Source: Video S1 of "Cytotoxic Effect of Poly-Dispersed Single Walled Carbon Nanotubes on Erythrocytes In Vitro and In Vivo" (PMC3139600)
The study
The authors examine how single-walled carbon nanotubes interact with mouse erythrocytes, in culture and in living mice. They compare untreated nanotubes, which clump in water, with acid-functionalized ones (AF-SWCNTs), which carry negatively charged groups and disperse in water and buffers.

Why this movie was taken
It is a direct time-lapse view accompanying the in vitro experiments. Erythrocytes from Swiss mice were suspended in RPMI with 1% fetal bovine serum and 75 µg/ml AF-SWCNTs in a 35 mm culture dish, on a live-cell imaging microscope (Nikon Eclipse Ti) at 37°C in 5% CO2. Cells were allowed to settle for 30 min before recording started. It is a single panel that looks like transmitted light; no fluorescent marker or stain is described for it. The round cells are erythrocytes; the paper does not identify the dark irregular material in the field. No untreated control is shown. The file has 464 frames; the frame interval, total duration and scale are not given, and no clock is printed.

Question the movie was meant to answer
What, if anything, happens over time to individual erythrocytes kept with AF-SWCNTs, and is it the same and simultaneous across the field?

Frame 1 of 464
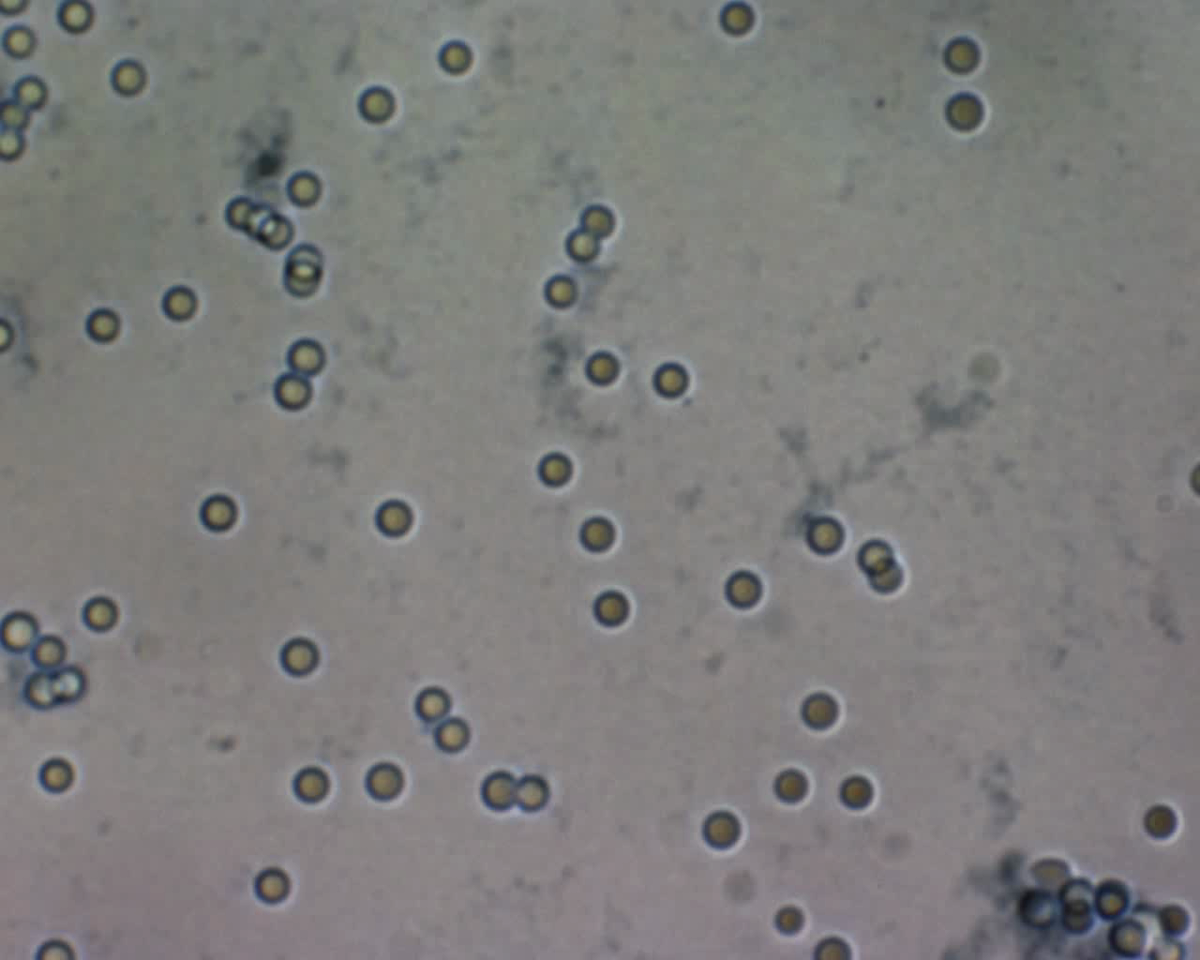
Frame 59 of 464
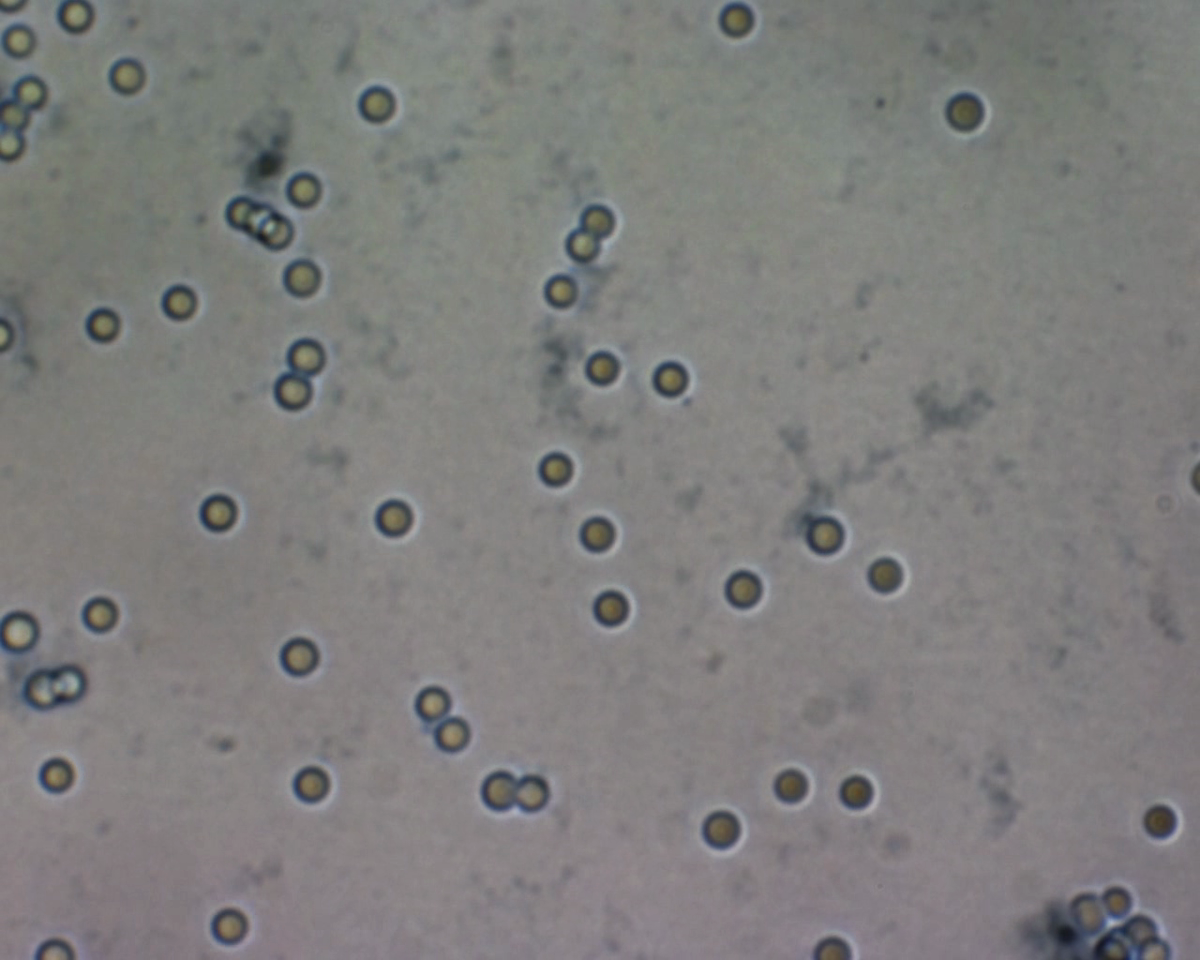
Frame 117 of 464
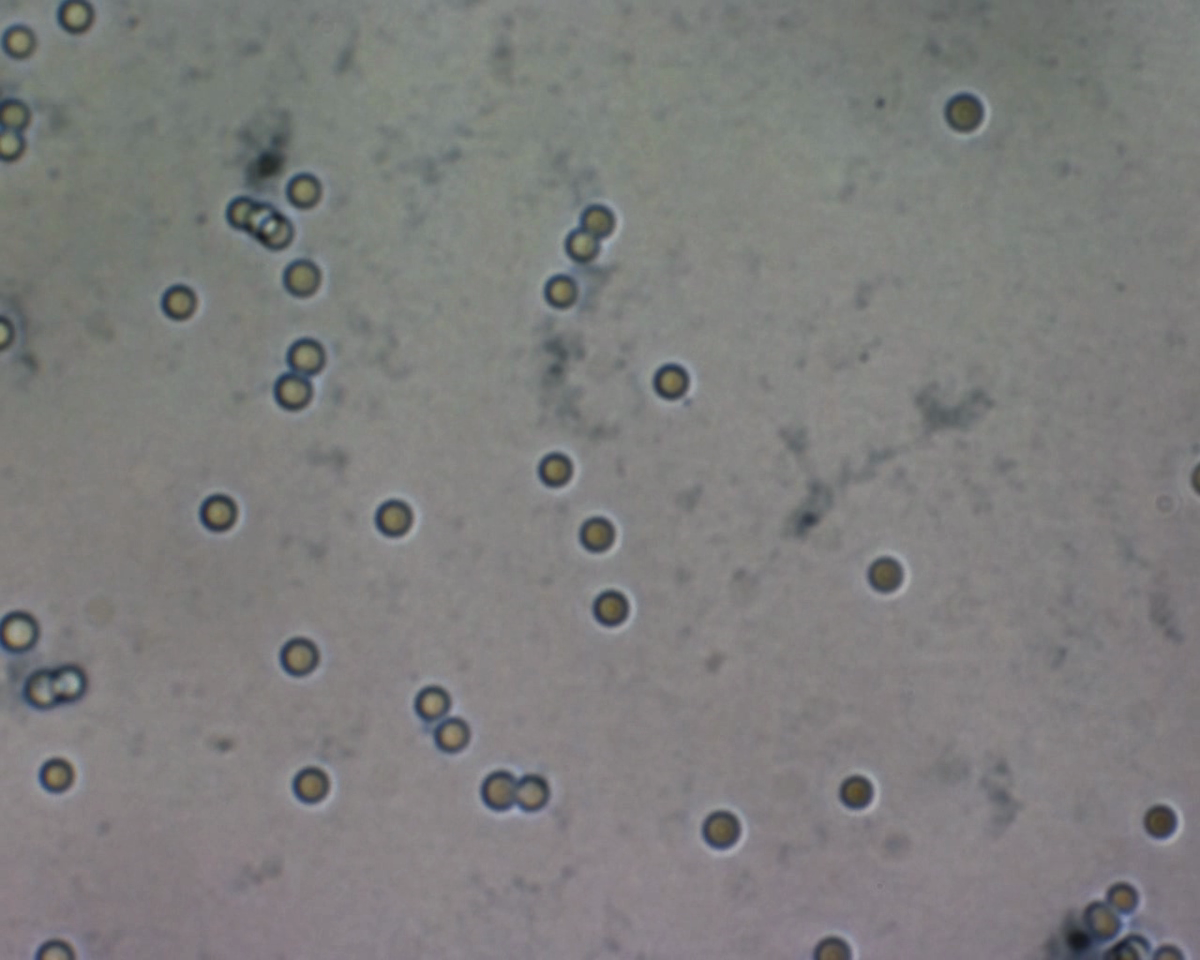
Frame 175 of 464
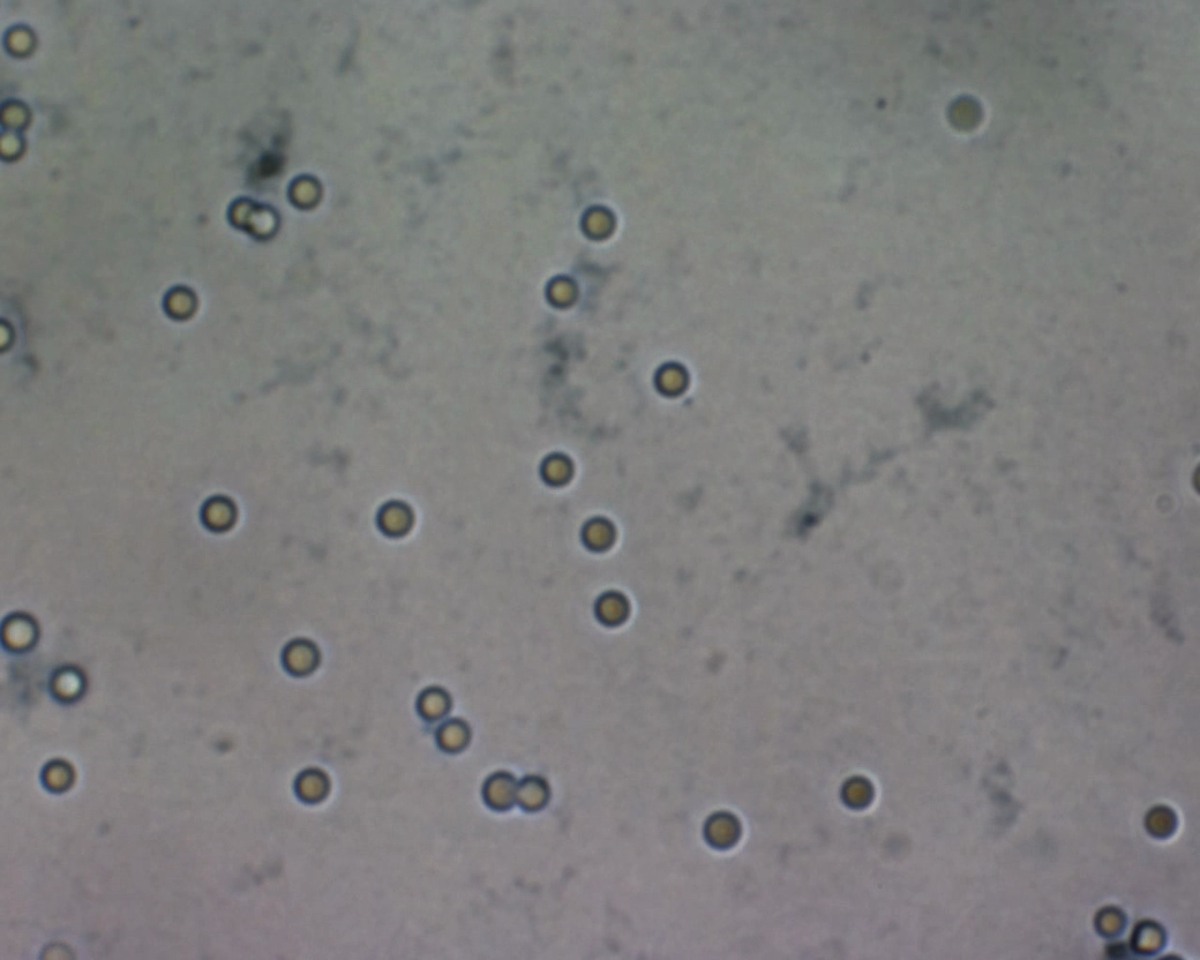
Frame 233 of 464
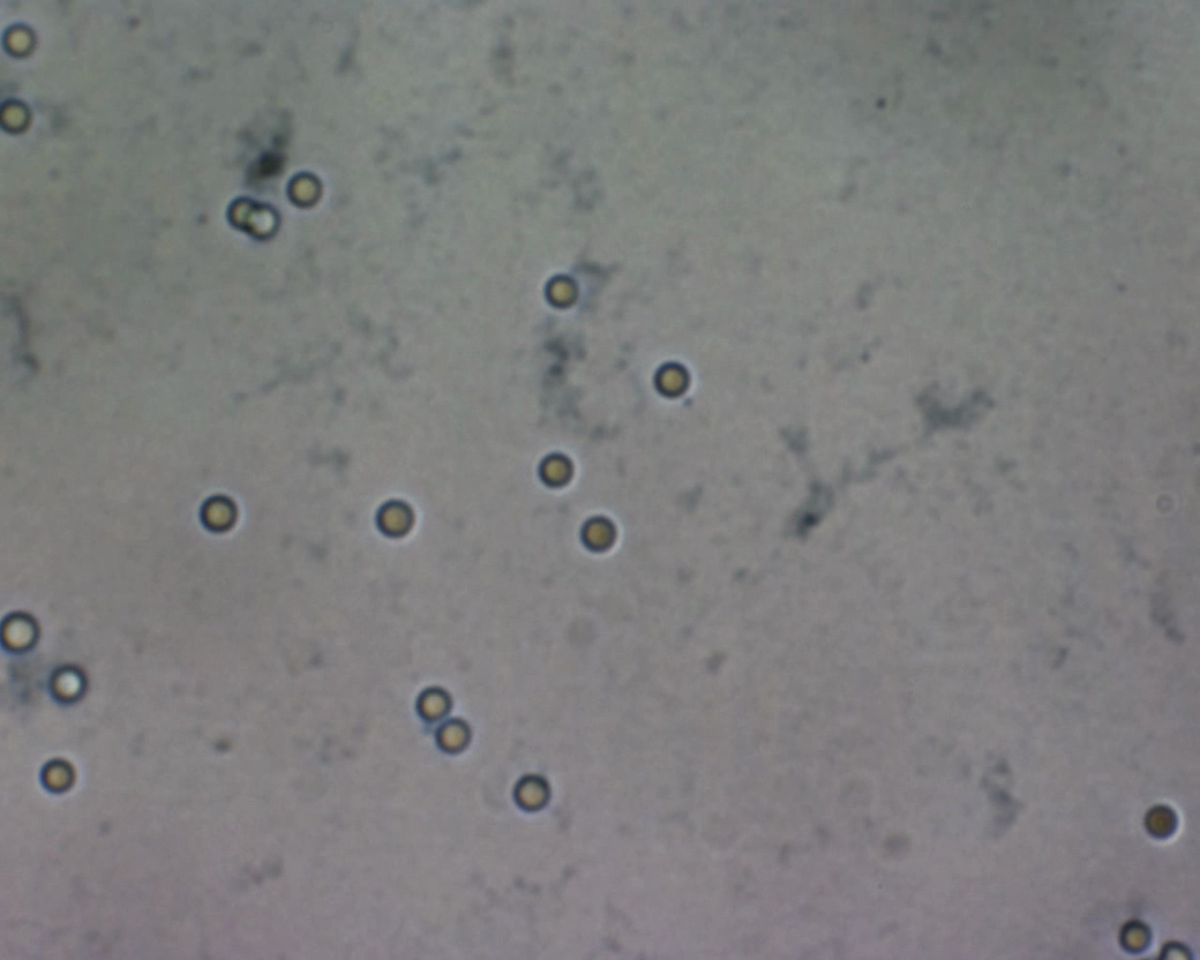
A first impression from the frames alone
Each erythrocyte holds its contents for a long time, then loses them in one rapid step. Seen: cells keep a sharp refractile rim and tinted interior, then within a few frames become smooth, rimless discs of about the parent's size, which fade. No shrinkage, crenation or blebbing is visible at this resolution, and no stable half-pale state; tinted rimless discs (for example frames 133, 186 and 349) are moments in the same loss. Established: osmotic rupture of a sphered red cell with no spare membrane is all-or-none. Inference: nanotube exposure may erode a hidden safety margin until a threshold is crossed, rather than opening a large leak straight away. Without an untreated control, the nanotube role is unproven.

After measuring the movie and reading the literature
Red cells stay full, then empty abruptly
In one movie of mouse red cells with acid-treated carbon nanotubes, each of 39 stationary cells lost most of its contrast within about nine frames, nearly all after a steady plateau, and at very different times from cell to cell; why they burst was not tested.

A rounded red cell has little spare membrane, so it is expected to hold its haemoglobin until the membrane gives way and then empty. The first reader proposed that this is what the movie shows. What caused the bursting cannot be tested here, because there is one movie and no untreated or unexposed cells. The time course can be tested, and it holds.

All 39 traced stationary cells fell to a quarter of their rim contrast within nine frames, 26 of them within five. Before that, 35 of 39 kept both rim and pigment signals within 10%. The exceptions include cell 14, which faded in both signals before collapse, and two cells disturbed by neighbours. An artificial 10% leak was flagged in 33 of 39 traces, so a leak that large would usually be seen and one of a few percent might not. Selecting cells stable for 40 frames also favours flat plateaus. Rim and pigment vanished together in 38 of 39 cells, none recovered, and a faint disc remained in place. Defocus or floating away is therefore not the general explanation. Collapse times ran from frame 63 to 385, without neighbour synchrony or relation to position or visible debris.

The interpretation is partly supported. Cells were round and nearly constant in radius, from which I infer that they were close to spherical when recording began. A hidden approach to rupture should appear as slight swelling. Dying cells did grow about a quarter of a percent more than cells still intact at the same time, in 12 of 14 by one edge measure, but two other measures gave 7 of 14 and two showed growth earlier as well. A global step near frame 140 shifted radii more than this. I treat swelling as a hint. Direct tearing, and damage by light, remain possible; the bulk controls of Figure 1 were not filmed.

The paper reports random lysis but says cells 'gradually disintegrated'. The population declines gradually; the counted cells do not. Figures 1-5 contain no single-cell time course. The nearest paper, PMC10097772, states that haemolysis begins abruptly whatever the agent; PMC8778525 models toxin lysis at a maximum volume, and PMC11987960 describes spherocytes that stay intact before lysing in surfactant. What is left is a count for nanotube-exposed cells and a correction of one word: a new case of a known kind. Filming untreated cells under the same light, with and without osmotic protectants, would decide the cause.

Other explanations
1) Defocus or float-off: about 3%. Against: discs stay put, pigment falls with the rim in 38 of 39, none of 39 recover, debris stays registered. 
2) Slow graded haemoglobin leak before collapse: about 5% as the general rule. Against: 35 of 39 within 10% on both signals. For: cell 14 declines in both signals, and leaks of a few percent, or of ions alone, would be missed. 
3) Direct tearing by a nanotube without swelling: about 30%. It also predicts abrupt, independent events. Only the fragile swelling hint speaks against it; lysis time is unrelated to visible debris, but dispersed tubes are invisible. 
4) Light-induced or culture haemolysis as a main contributor here: about 20%. Photohaemolysis also begins suddenly (cited in PMC10097772), and no control was filmed. Bulk controls in Figure 1 lose few cells over 24 h, but not under microscope light. 
5) Compression: may shift an onset by a frame or so; cannot make the plateau or the lasting disc. 
(3 and 4 concern the cause and overlap with the abrupt-haemolysis description, so the figures do not add to 100%.)

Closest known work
Nearest: PMC10097772 (opened by passages). Electroporated erythrocytes become spherocytes, begin haemolysis suddenly, lose refractility in about 1.5 s and end as ghosts; it states that onset is abrupt independent of the haemolysing agent (citing Heedman 1958) and that photohaemolysis begins suddenly (citing Marsden). Same: holding, sudden step, ghost. Differs: agent, and jet-driven cell motion not visible here. 
PMC8778525 (opened by passages): a bacterial toxin swells erythrocytes to a maximum tolerated volume, then lysis; population data. 
PMC11987960 (opened by passages): with SDS, remaining cells are spherocytes, intact for a time before lysing; saponin gives inflation to spherocytes, then lysis. 
PMC3393720 (search abstract only): functionalized multiwalled nanotubes damage red cells; no single-cell kinetics in the abstract. 
PMC3139600 (source, opened): random lysis, called gradual. 
Left as new: only that the abrupt single-cell course is now counted for carbon-nanotube-exposed cells, and that it corrects the word 'gradually'.

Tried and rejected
Early-lysing cells empty more slowly: time to 10% against lysis time gave rho -0.53 and -0.55 after adjustment, but the yellow signal after collapse gave rho 0.04 and no subset was significant; rejected as contrast or tail bias. Spatial wave, neighbour contagion, debris proximity: none found. Dark patches at the site after lysis: may be debris under the cell, not pursued. Cells 33, 36, 75, 124 and 129 were left out of the aligned average because neighbours overlap or arrive; with them included the plateau counts are the 'of 39' figures. Tracking needed at least 40 stable frames, so early losses are under-sampled and a flat plateau is partly favoured by selection; one earlier loss checked by eye behaves alike. No absolute times: no frame interval. Crops in checks missed the intended cells.

